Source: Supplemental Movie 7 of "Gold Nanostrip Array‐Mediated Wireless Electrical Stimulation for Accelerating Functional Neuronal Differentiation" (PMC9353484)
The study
The authors culture neural stem cells from the forebrains of E13.5 C57BL/6 mouse embryos in neuronal differentiation medium, on ordinary tissue culture plastic or on gold nanostrip arrays, with or without a rotating magnet that induces electrical signals in the gold. They test how this affects differentiation.

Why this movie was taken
It is part of a functional test of the differentiated cells. Cells are loaded with the calcium dye Fluo-4 AM (green, brighter when intracellular calcium rises) and imaged by confocal microscopy while a neurotransmitter is applied at 500 µM; the printed label says GABA. From the text this is most likely the control on plastic without the magnetic field, which was imaged at day 7, 9 or 10; the day is not stated for this file. A similar GABA movie exists for cells on gold with the field at day 5, so the condition is not fully certain. Single panel; scale bar 250 µm. Frame interval and moment of GABA addition are not given.

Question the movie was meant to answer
Does intracellular calcium in these cells change when GABA is applied, and if so when and where?

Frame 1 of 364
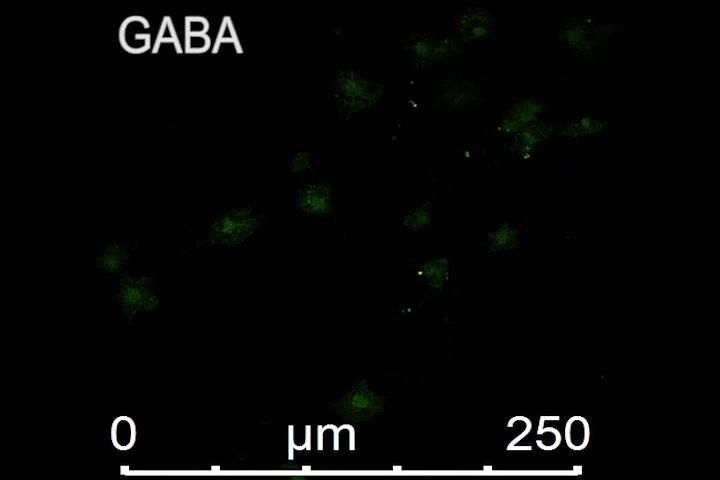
These cells are the progeny of embryonic forebrain neural stem cells, a sparse culture of about seventeen whose bodies, mostly 15–25 µm across, sit apart or in small groups. Such cultures usually mix neurons, glia and remaining progenitors, and Fluo-4 alone cannot tell them apart.

At rest, a cell's pumps and exchangers hold cytosolic calcium near 100 nM, far below the level outside. The experiment asks whether GABA breaks that rest. GABA opens GABA-A receptors, which are chloride channels. In immature neurons the importer NKCC1 keeps internal chloride high, so chloride leaves, the membrane depolarises and voltage-gated calcium channels can open [PMC9221351]. As KCC2 later lowers chloride, GABA turns inhibitory and calcium need not rise. Astrocytes can also respond, partly through GABA-B receptors and internal stores [PMC12257579]. A rise would therefore show working receptors, but not by itself neuronal maturity.

For now the cells appear to be at rest: Fluo-4 is dim in every cell body. One compact cell is about twice as bright as most others and one is a blurred haze, probably lying out of focus; a single-wavelength dye gives no absolute calcium, so such differences may only reflect dye load, cell thickness or focus, and this frame serves as each cell's own baseline. Processes are barely traceable. The few compact bright spots beside cells are probably dye trapped in vesicles, swellings on processes or cell fragments, rather than signalling. Whether GABA is already present is unknown.

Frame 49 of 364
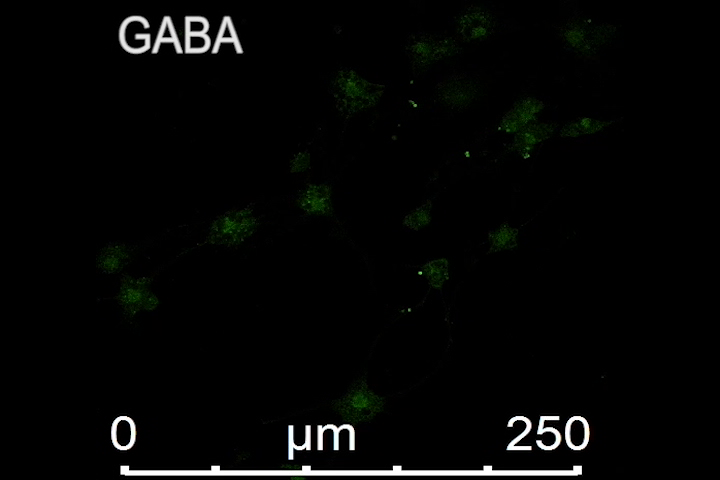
The cells remain at rest: Fluo-4 stays at its baseline level in every cell body, and none shows a transient, either alone or with its neighbours. Calcium entry and release therefore appear balanced by extrusion and uptake into stores. Young neurons and progenitors often fire spontaneous calcium transients, but none is evident here, although brief ones could fall between the frames compared. Either GABA has not yet reached the cells or it has not yet raised their calcium detectably; the movie does not say which.

The compact spots beside the cells keep their place and brightness, which favours trapped dye or debris over signalling. Fine processes are now easier to trace, including two that curve between a triangular cell and the cell below it, so the cells are less isolated than I first described. With the somata unchanged, this slight gain in process visibility is probably due to image compression or focus, not a calcium rise, and contact alone does not show synapses.

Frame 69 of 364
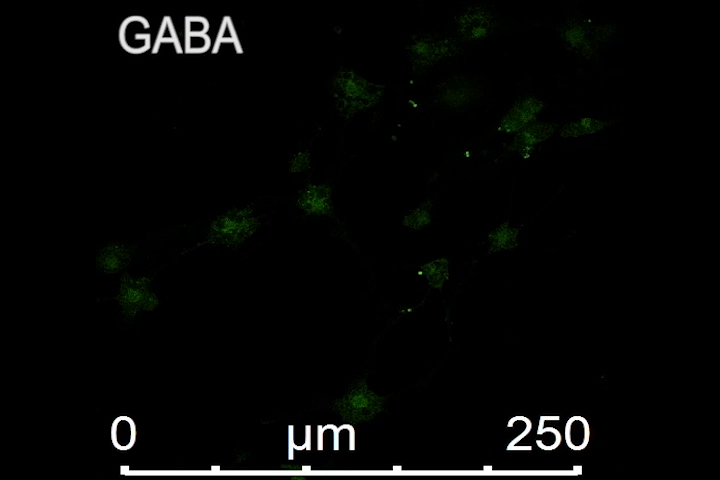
The cells are still holding calcium at rest: no cell body brightens in Fluo-4, and no signal spreads from one cell to the next. A strong calcium entry through voltage-gated channels, or a release from stores, would be expected to lift the whole soma, and nothing of that kind appears. The dye also shows no clear dimming, so bleaching or leakage is not obviously masking a rise, though a small or brief one could still go undetected. Whether GABA has reached the cells remains unknown, so this is not yet evidence that they fail to respond.

The fine processes, including the pair between the triangular cell and the cell below it, fade in and out slightly without any matching change in the somata. This supports the earlier reading that their visibility reflects compression or focus rather than calcium. The rounder, brighter centre in several cells, such as that lower cell, is probably the nucleus, where Fluo-4 often gives a stronger signal at rest.

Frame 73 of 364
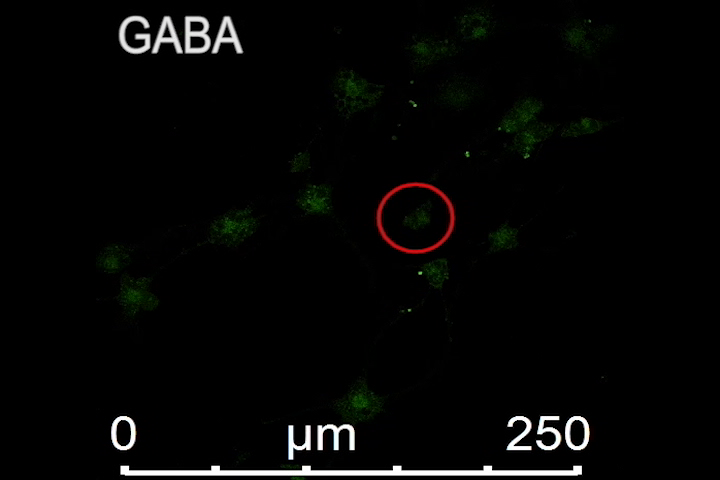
No cell has yet raised its calcium: the somata stay near their resting Fluo-4 level, so neither calcium entry nor store release is evident. The authors have now ringed one cell, the small soma above the triangular cell. The ring is their mark rather than a cellular event, and it probably singles out a cell whose response they want followed. It does not establish when GABA was added.

The ringed cell is, if anything, slightly fainter than before. With no sign of a preceding rise, and with similar faint shifts in the texture of other cells, this is more likely noise or video compression than a real fall in calcium. Its soma is about 15 µm long and tapers at one end into a short extension, which would fit a young neuron or a progenitor, but shape and Fluo-4 cannot decide. Its low starting signal gives a clear baseline: strong calcium entry should brighten the soma well above this level.

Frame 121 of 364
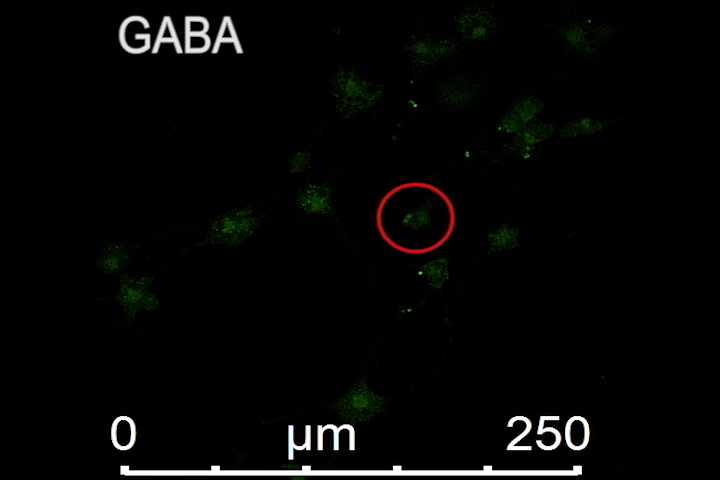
The ringed cell now shows the first change that outlasts the flicker, confined to the soma pole opposite its tapered extension. Fluo-4 begins to brighten there at frame 93 and climbs sharply at 97, as one point on the flank of the pole. By frames 117–121 a second point, about 3 µm away at the very tip, has joined it while the first is still bright. Together they lift the pole to about twice its earlier level; the rest of the soma rises little if at all, and neighbouring cells stay at rest.

This could be a local calcium rise, through clustered channels or release from nearby endoplasmic reticulum, that recruits a second site along the cell margin while buffers and pumps limit its spread. Depolarisation by GABA would reach all of such a small soma almost at once, so a signal confined to one pole would require unevenly placed calcium channels or a local store. Alternatively, dye-filled organelles may have moved into the confocal plane, which could also look small and persistent. Spread through the soma would favour calcium signalling. Without the time of GABA addition, the change cannot yet be attributed to GABA.

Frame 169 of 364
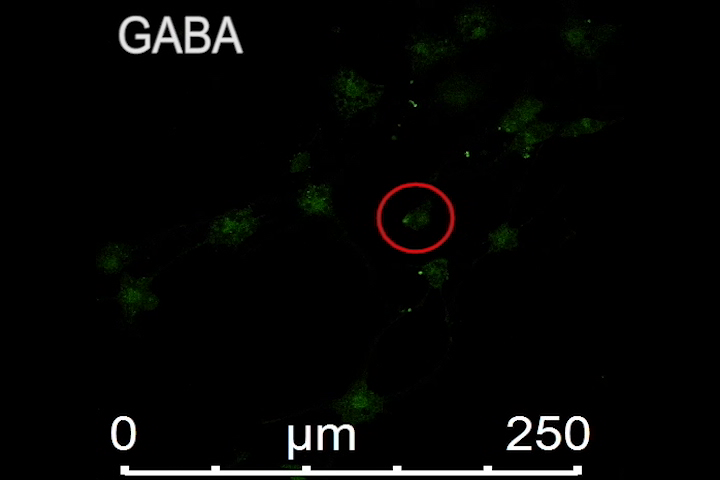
The ringed cell keeps its bright pole, but the signal moves along the margin. The tip point overtakes the flank point by about frame 133 and keeps strengthening to about 160–170, while the flank point fades, so that by 169 a compact bright tip dominates. The pole as a whole peaks earlier, near frames 131–141, at a little over twice its starting Fluo-4 level. The rest of the soma stays near rest.

A hand-over between two spots about 3 µm apart fits a calcium signal that starts at one release or entry site and recruits the next. It also fits two dye-filled compartments, or one elongated one, tilting or sliding through the focal plane. Because both points are bright together for many frames, a single small organelle moving between them does not explain it alone. Free calcium diffuses and is pumped away quickly, so such steep, lasting high spots would need continuous entry or release; the unknown frame interval leaves that possible, and the two readings stay about even.

No other soma shows an abrupt rise, so there is still no culture-wide response to GABA, if it has been added.

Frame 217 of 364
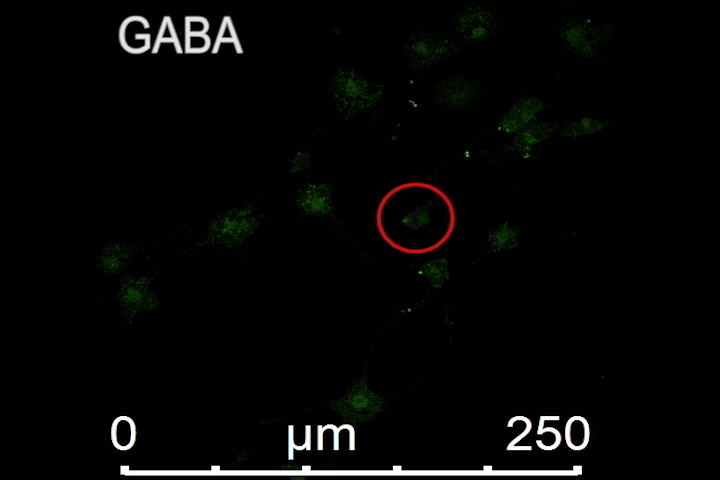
The ringed cell is losing signal at its pole, but slowly and unevenly. From frame 169 to 217 the flank point fades to about a third of its peak gain in Fluo-4, whereas the tip keeps roughly two thirds of its own and is still about twice as bright as the centre of the soma. The soma itself stays near its resting level, so the signal declines in place rather than spreading inward.

A rise over tens of frames and a slower fade is what a local calcium rise would do once entry or release weakens and pumps, exchangers and store uptake catch up. Dye-filled organelles drifting out of the confocal plane could fade the same way, and focus does appear to be creeping. The blurred cell and the outermost cell on its side of the field brighten gradually from about frame 165, while the compact spot beside the triangular cell dims. These same cells and spots also drift in the same directions in the study's acetylcholine recording of this field, so the slow changes are probably focus or dye drift rather than GABA acting.

No soma brightens abruptly. If GABA is already present, it has not produced a widespread calcium rise.

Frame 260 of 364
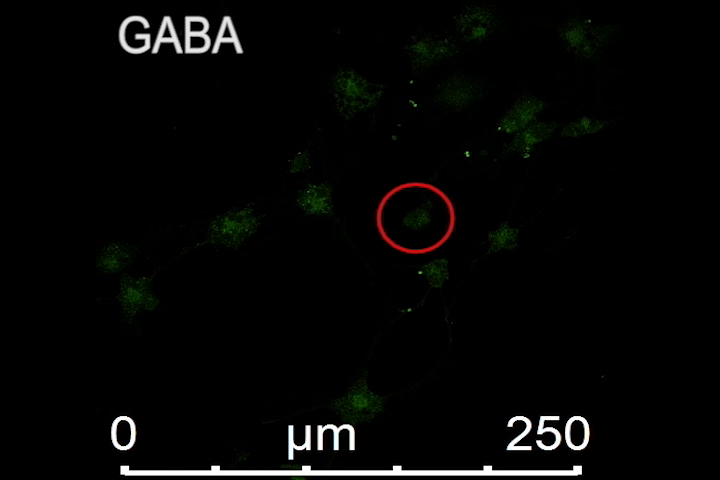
The ringed cell has come close to rest. The tip of its pole keeps well over half of its Fluo-4 gain until about frame 250, then drops in two quick steps, at 251 and 260, and no distinct point remains. The episode, which began at frame 93, therefore ran from one point on the flank to another at the tip and ended there without filling the soma.

If it was calcium, entry or release at that pole has stopped, and pumps, exchangers and store uptake have removed the excess. The soma still holds its dye, so the loss does not reflect a leaking or dying cell. Full reversal fits a local calcium signal, but the slow decline followed by a sudden final loss would also suit a dye-filled compartment slipping out of the confocal plane. A repeat at the same pole would favour signalling, though an organelle could also drift back into focus.

The other somata show no abrupt change, so any response so far is confined to part of one cell, and its link to GABA remains unproven.

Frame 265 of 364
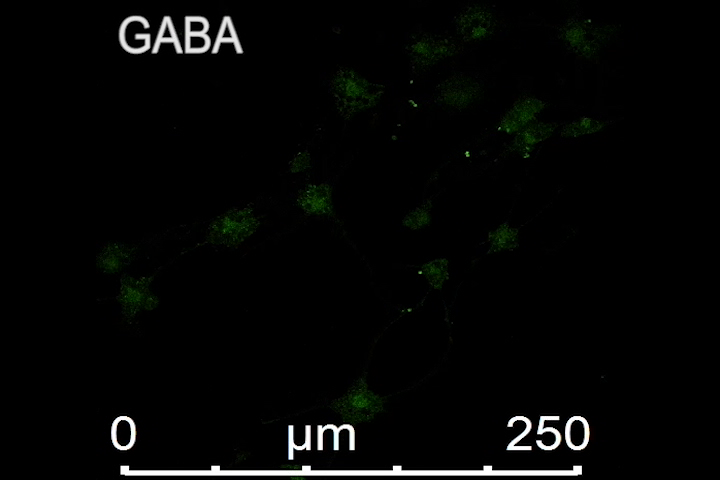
The cells remain at rest, and no new calcium signal accompanies the removal of the authors' ring. The formerly ringed cell does not brighten: its soma keeps the same Fluo-4 level across this step, and its pole falls a little further, back to where it stood before the episode. Its tapered extension can be followed a little farther now that the ring no longer crosses its path, which shows more of the cell's shape but reports no calcium.

The local signal has not restarted. The ring was present throughout the bright pole's appearance and fading, which suggests the authors mark that episode as their response of interest. Their choice does not settle whether it was calcium or a dye-filled organelle passing through focus, nor when GABA arrived. The remaining frames can still show a repeat or a later, wider response.

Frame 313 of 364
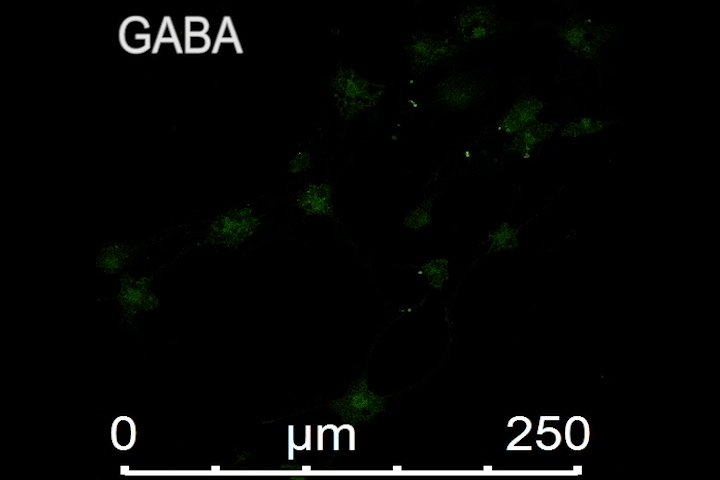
The cells show no new calcium signal: from frame 265 to 313 no soma has an abrupt or lasting rise in Fluo-4, and nothing spreads between cells. In the formerly ringed cell the once-bright pole does not light again but settles about a quarter below its level before the episode, while the soma's centre is unchanged. A fall limited to the pole would fit that thin margin moving slightly out of focus, or losing dye-filled material that had been there; a plain return of calcium to rest would not by itself require it. This leans modestly toward a structural part in the episode, without excluding calcium.

A second small soma, beside the compact bright cell, carries a point at its edge. It is not new: it has been visible on and off since about frame 60 and has slowly strengthened, while the rest of that soma does not brighten. It behaves more like dye in an edge structure coming into focus than a response.

If GABA is present, these cells are not showing the broad calcium entry expected of strongly depolarised immature neurons. Inhibitory GABA, few receptors or calcium channels, or a non-neuronal identity could each explain that, and this movie cannot separate them.

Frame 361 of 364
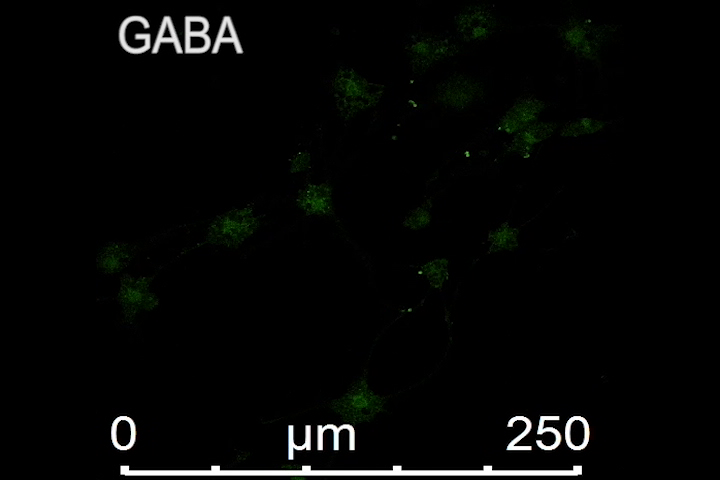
The cells end the movie without a new calcium response: from frame 313 to 361 no soma brightens abruptly in Fluo-4, and no signal passes between neighbours. The formerly ringed cell stays dim, with no second signal at its once-bright pole. The point on the edge of the small soma beside the compact bright cell persists but does not spread.

Over the whole recording, one reversible event stands out, two neighbouring points at one pole of one cell. Slower changes run alongside it: the blurred cell and the outermost cell on its side end about 40% brighter, and the spot beside the triangular cell about a third dimmer. The acetylcholine recording of this same field shows nearly the same cell-by-cell pattern, so these are not specific to GABA and are probably focus or dye drift.

If GABA was present, most of these cells did not turn it into a detectable calcium rise. In the study's other GABA recording, of different cells, a whole soma more than doubles in brightness and stays bright for a long stretch, so the dye can report a full response. Mature, chloride-lowering neurons, cells lacking GABA-A receptors or calcium channels, and glia or progenitors would all look alike here, and without a strong calcium stimulus in this dish, weak dye sensitivity is not excluded.

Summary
These neural stem cell progeny hold cytosolic calcium low by pumping, exchange and store uptake. GABA could break that rest if GABA-A receptors depolarise cells that still have high internal chloride, opening voltage-gated calcium channels; once KCC2 lowers chloride, GABA usually inhibits instead. Through frame 89, Fluo-4 stays near baseline in about seventeen somata. The one distinct event occurs in a small soma, ringed by the authors from frame 73 to 264. At the pole opposite its tapered extension, one point lights at frames 93–97, and a second, about 3 µm away at the tip, joins by 121 and takes over by about 133. The pole peaks near 131–141 at a little over twice its start, is still clearly bright at 217, then drops at 251 and 260. It never fills the soma or reaches neighbours, and afterwards the pole settles about a quarter below its earlier level. It may be a local calcium rise that recruits a second site, or dye-filled compartments passing through focus. No repeat or abrupt wider response follows by frame 361. A few cells and spots also drift slowly, probably through focus or dye changes.

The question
The movie answers this partly. It shows no culture-wide calcium rise: most somata in frames 1, 169 and 361 stay within about 15% of one another's starting pattern. Two cells, one of them out of focus, gain about 40%, but gradually, and the same cells do so in the acetylcholine recording of this field, so that is not specific to GABA. One cell shows a reversible Fluo-4 increase at one soma pole (start 93, peak 131–141, essentially gone by 260), which the authors' ring suggests is their response of interest. I would call it a possible local calcium response, not a proven one. It contrasts with the study's other GABA recording, where a whole soma more than doubles in brightness. Whether the event follows GABA cannot be judged, because the moment of addition and frame interval are unknown. Lack of a wider rise does not show that GABA receptors are absent, since inhibitory GABA, non-neuronal identity or poor dye sensitivity would look similar.

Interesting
First, the ringed cell's signal passes from one point to another along the pole opposite its tapered extension. This could mean clustered calcium channels or a local store recruited in sequence; confidence is low, because dye-filled organelles could look the same, and the dimmer pole afterwards hints at a structural change. Fast z-stacks with a membrane or organelle dye, then calcium-free medium or store depletion, would separate these.

Second, only one cell changes abruptly although fine processes link several cells. Responsiveness may differ with cell type or chloride level, or the event may be spontaneous. The lack of spread is fairly clear; its cause is not. A vehicle control, GABA-A block, a final potassium or ionophore pulse, and staining of the same cells for neuronal and glial markers and KCC2 would test this.

Third, the compact spots below the triangular cell lie along a process, near where another process seems to arrive (frame 265). They could be varicosities or a contact site rather than debris, so my earlier reading is less secure. Confidence is low; staining for tubulin and synaptic proteins would test it.

